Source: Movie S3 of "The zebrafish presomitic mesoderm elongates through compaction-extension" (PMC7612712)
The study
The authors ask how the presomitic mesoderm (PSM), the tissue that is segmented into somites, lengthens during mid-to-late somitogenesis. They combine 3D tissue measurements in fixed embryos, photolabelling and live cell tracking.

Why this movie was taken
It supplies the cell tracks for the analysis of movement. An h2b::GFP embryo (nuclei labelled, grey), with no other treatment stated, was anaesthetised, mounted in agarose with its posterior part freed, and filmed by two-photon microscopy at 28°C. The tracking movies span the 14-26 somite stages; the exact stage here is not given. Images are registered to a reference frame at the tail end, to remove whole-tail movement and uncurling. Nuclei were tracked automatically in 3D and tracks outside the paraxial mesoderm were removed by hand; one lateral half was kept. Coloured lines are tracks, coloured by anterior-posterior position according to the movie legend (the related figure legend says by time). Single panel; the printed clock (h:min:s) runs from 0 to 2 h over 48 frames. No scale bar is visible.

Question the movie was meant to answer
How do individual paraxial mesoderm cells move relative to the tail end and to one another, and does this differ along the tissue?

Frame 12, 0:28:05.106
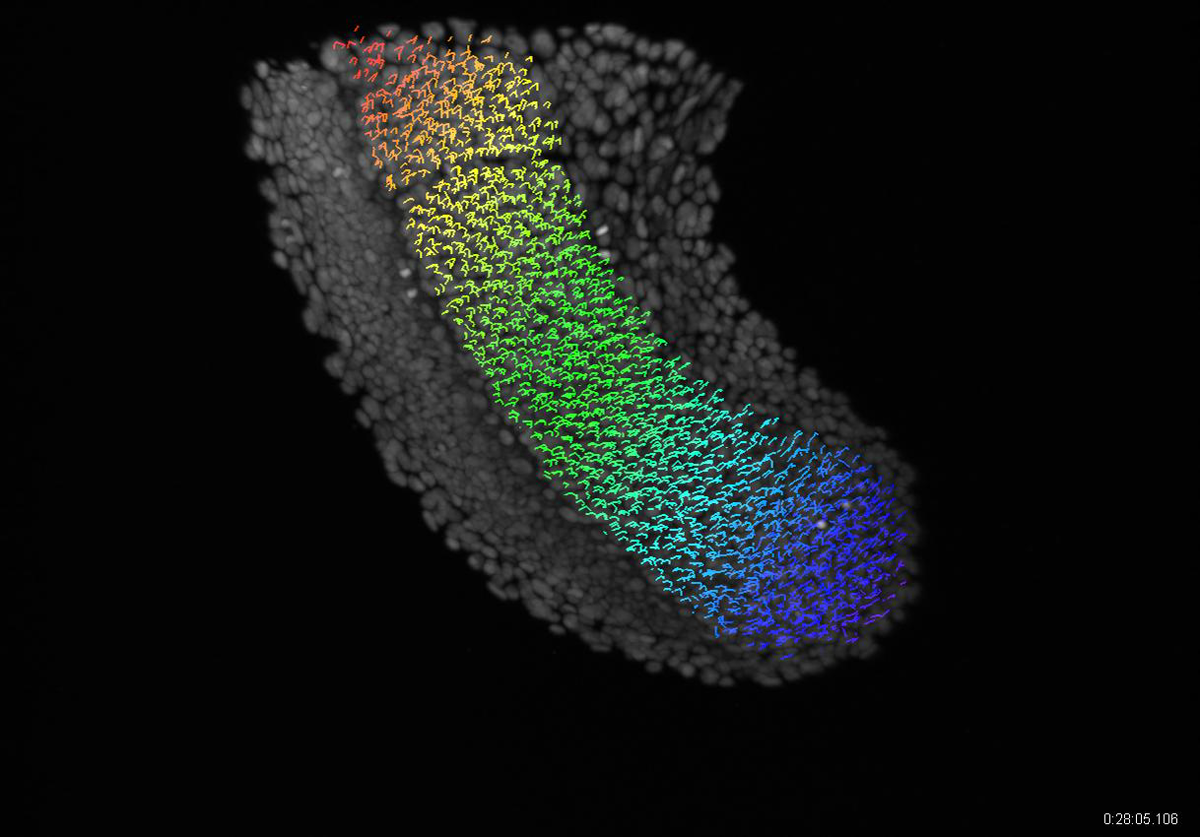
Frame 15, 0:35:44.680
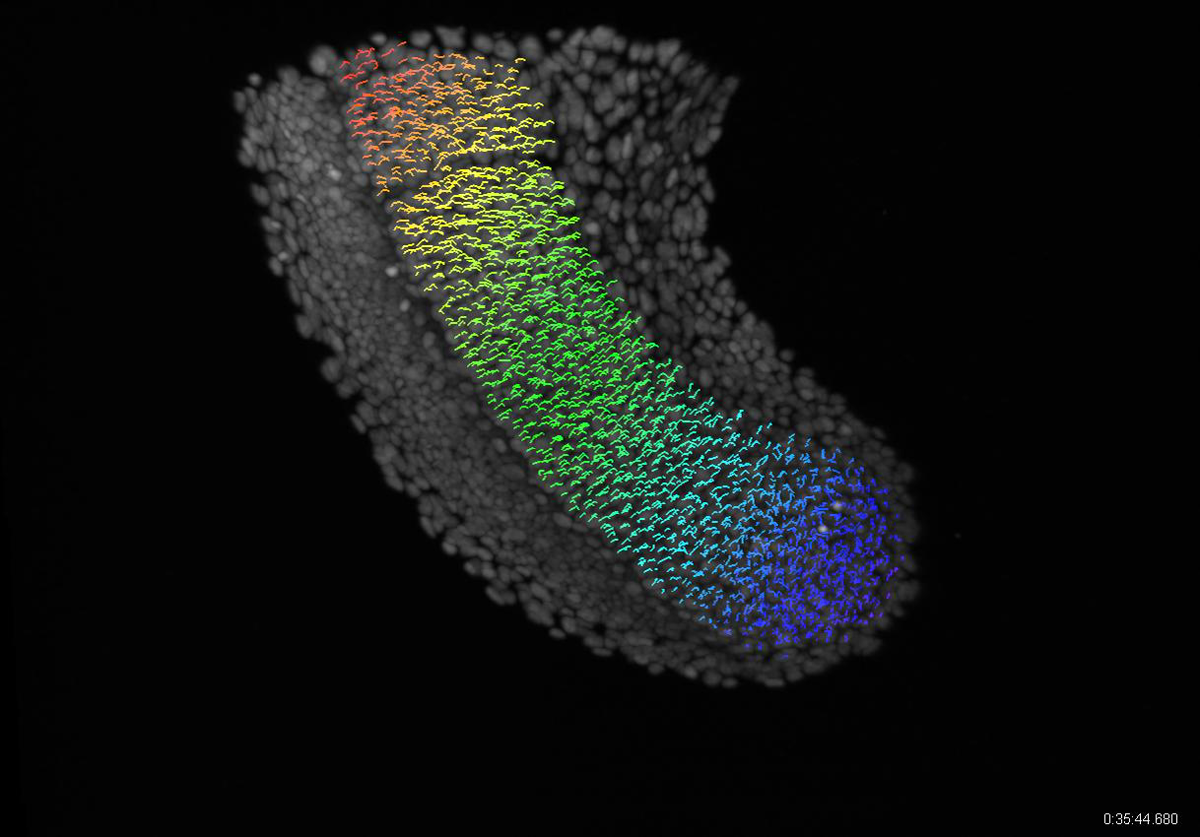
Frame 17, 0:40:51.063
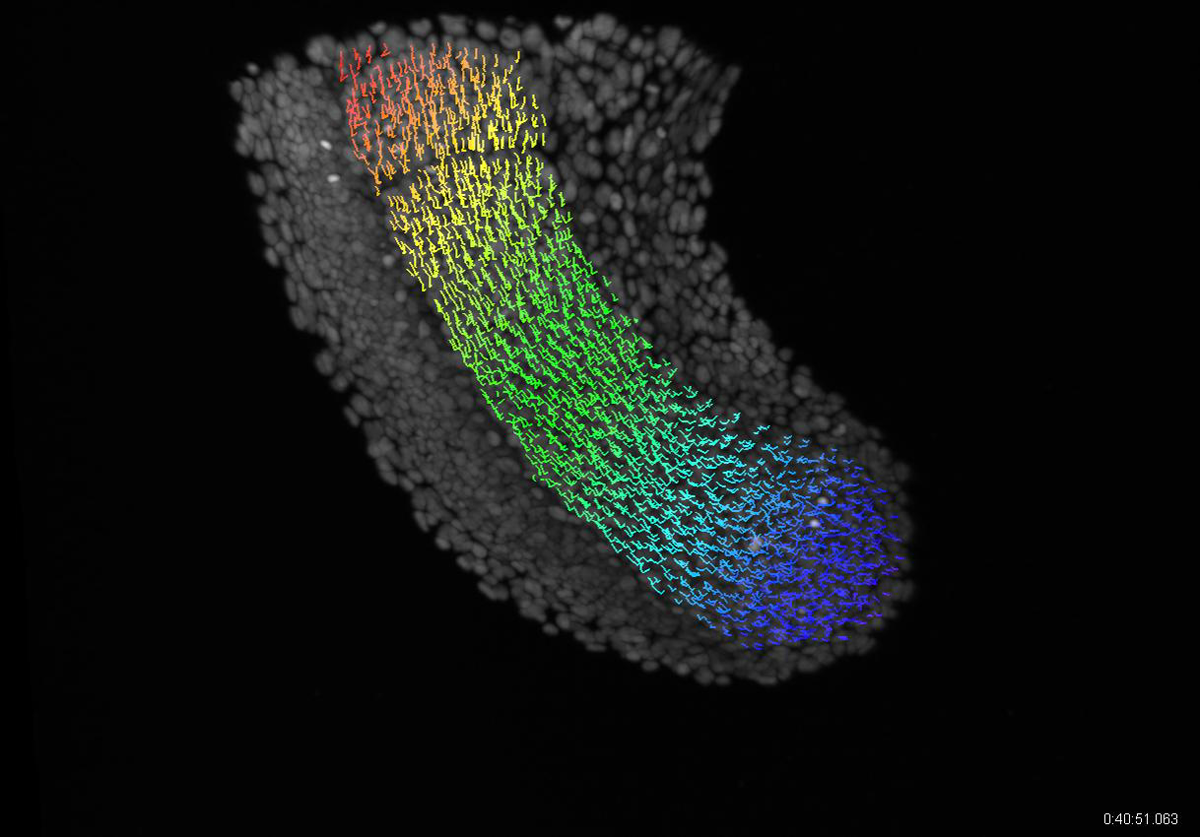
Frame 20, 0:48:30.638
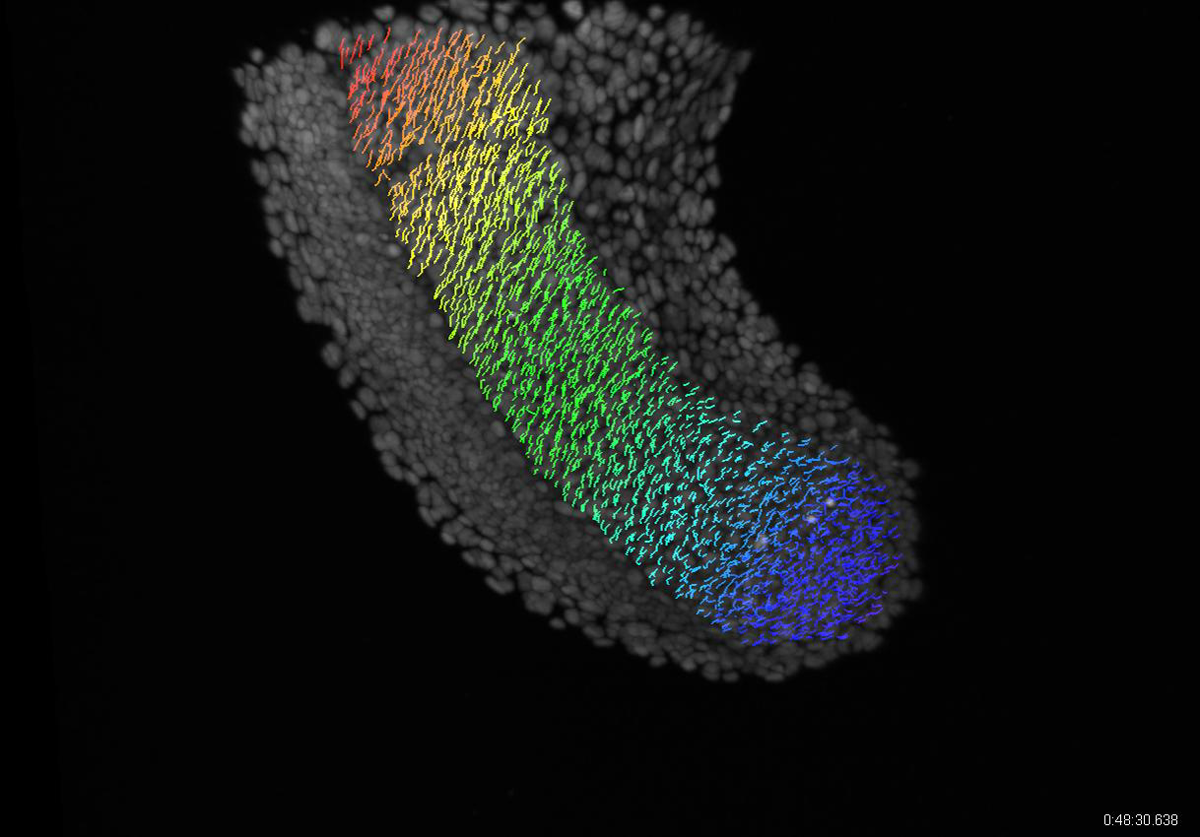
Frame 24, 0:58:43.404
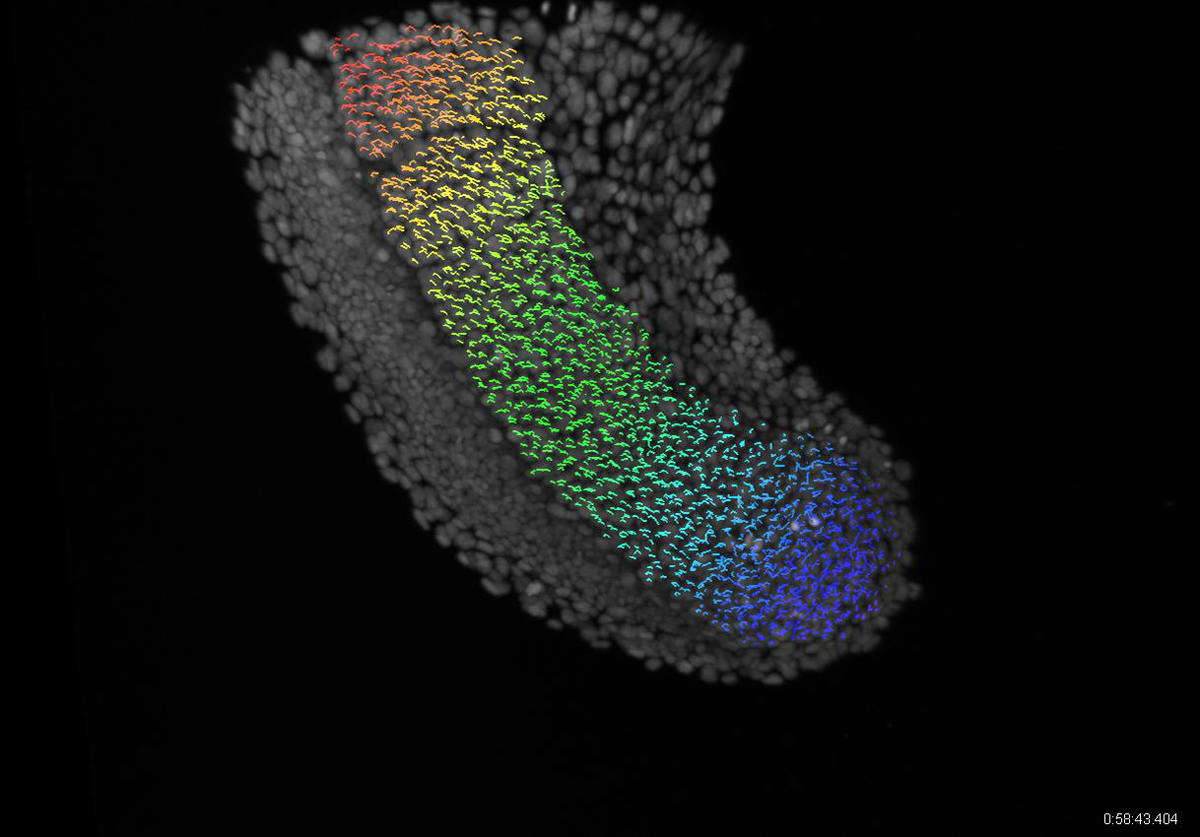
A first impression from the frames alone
The whole-tail swing looks periodic, at about 25 min, close to the pace of segmentation. Seen: the reversals follow a repeating order. Anterior drift tilts ventrally, then gives way to a dorsal sweep, and anterior drift resumes. Dorsal sweeps are visible around frames 12-15, 22-24, 33-35 and 43-45, so they start about 10-11 frames (roughly 25-28 min) apart, four times running. The notes treated the reversals one by one as residual motion and did not note this regularity. Established: zebrafish somites form roughly every half hour near 28°C. Inference: the swing could be an instrumental cycle (heater, stage or room temperature, or registration) or a rhythmic tail bend mechanically linked to segmentation. Four cycles in one embryo cannot separate these, and the instrumental cause is the safer default. If the cycle is instrumental, it also makes tracks look alternately coherent and disordered, so it matters for the analysis either way.

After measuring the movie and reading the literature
Rhythmic tail swing comes from image registration
In one zebrafish movie the tail seems to rock back and forth every 25 minutes, but the turning part of that motion comes from straightening the images with a hand-placed marker reset every five frames, and the real tail uncurls without that rhythm.

Two limits first. Unregistered frames and the other tracking movies are not supplied, so this rests on one embryo. And my test on translation did not come out clean; the strong result is for rotation.

The first reader saw something real in the movie. The whole tail, neural tube and ventral tissue included, drifts one way, swings back and starts again about every 25 minutes. Matching unlabelled nuclei outside the coloured tracks, I find peaks at 24.7 to 25.9 minutes in rotation and in both directions of translation. All three alternate in sign in 8 of 8 five-frame blocks between frames 5 and 45. Known injected rotations are recovered to a few thousandths of a degree.

The rotation is not in the embryo. Because the stack was turned to hold the tail end still, an empty wedge grows at the left, and its edge records how far the software turned each image. From frame 16 that angle is a chain of straight segments with corners at 6 of 6 multiples of five. Tissue rotation follows it over six blocks (r = 0.96). With the correction removed, the tail uncurls in one direction at 0.24 to 0.54 degrees per frame, unevenly but without alternation, and the 10-frame power falls from 0.72 to 0.012.

A rhythmic bend predicts that anterior tissue turns relative to posterior tissue, whatever the registration does. It does not (P = 0.85). An added bend of 0.15 degrees per frame would always have been found; 0.1 or less could be missed.

The paper supplies a mechanism: a reference frame set by hand, adjusted every five frames and interpolated linearly. A misplaced key would make one interval over-corrected and the next under-corrected, so two intervals, 25.5 minutes, look like a cycle. The corners are measured; hand error as their cause is inferred.

Translation is less certain. The edge shift also has corners every five frames, but subtracting it leaves much of the 10-frame power. A single projected edge of a tilted volume may be a poor guide, or some motion is real. That the visible translation reverses on the same keys favours registration.

The figures on tracking (3, 4, S3-S8) do not plot this residual. Neighbour exchange should be little affected and net displacement over an hour or more probably little (inference); short track tails and frame-to-frame direction in this movie should not be read as collective migration. I found no report of a 25-minute tail swing.

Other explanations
1. Real rhythmic tail bend, about 1%. It should turn anterior against posterior tissue, which rigid registration cannot create or remove. Measured 0.028 deg/frame, shuffle P = 0.85. An added bend of 0.15 deg/frame or more is detected at 24 of 24 phases, 0.10 at 8 of 24, 0.05 at 0 of 24, so a bend of about 0.1 or less is not excluded.
2. Real whole-tail rotation, about 1%. De-registered rotation has almost no 10-frame power.
3. Real translation of tail, stage or temperature cycle, about 6%. For: translation left after de-registration still has 10-frame power. Against: observed vx and vy change sign on the same five-frame keys as the rotation in 8 of 8 blocks, an unlikely match for an independent cycle, and the edge translation itself has corners there.
4. Hand keys faithfully following a real rotation cycle, under 1%. The correction would then cancel it; instead tissue and applied rotation vary together (r = 0.86 per step; raw against applied -0.28).
5. Chance: disfavoured by shuffle and shift tests.

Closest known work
Nearest opened: PMC7612712 (source). Same: it states the five-frame keys and linear interpolation. Different: it does not report the periodic residual. What is left as new is only a technical note that the residual exists, with its size and timing in this movie.
PMC13096779 (same group, light-sheet tailbud; opened by keyword). Same: intermittent recentring of a moving tailbud, with visible stage movements registered out afterwards. Different: automatic phase correlation; no periodic residual described in those passages.
Not opened, abstracts or openings only: PMC11355451 (drift correction); PMC8327291 (notochord and axis elongation). Searches for rhythmic tail movement showed none in titles and openings.

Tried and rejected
Translation could not be cleanly de-registered: the edge method left 10-frame power (31 of 53.5) and alternating raw values. Edge fits on frames 13-15 had few points and were dropped. Movie S2 failed as an unregistered control. My earlier wording that the raw tail uncurls 'steadily' at 0.42-0.54 left out the 16-20 block (0.24) and the steps after 45 (0.11).

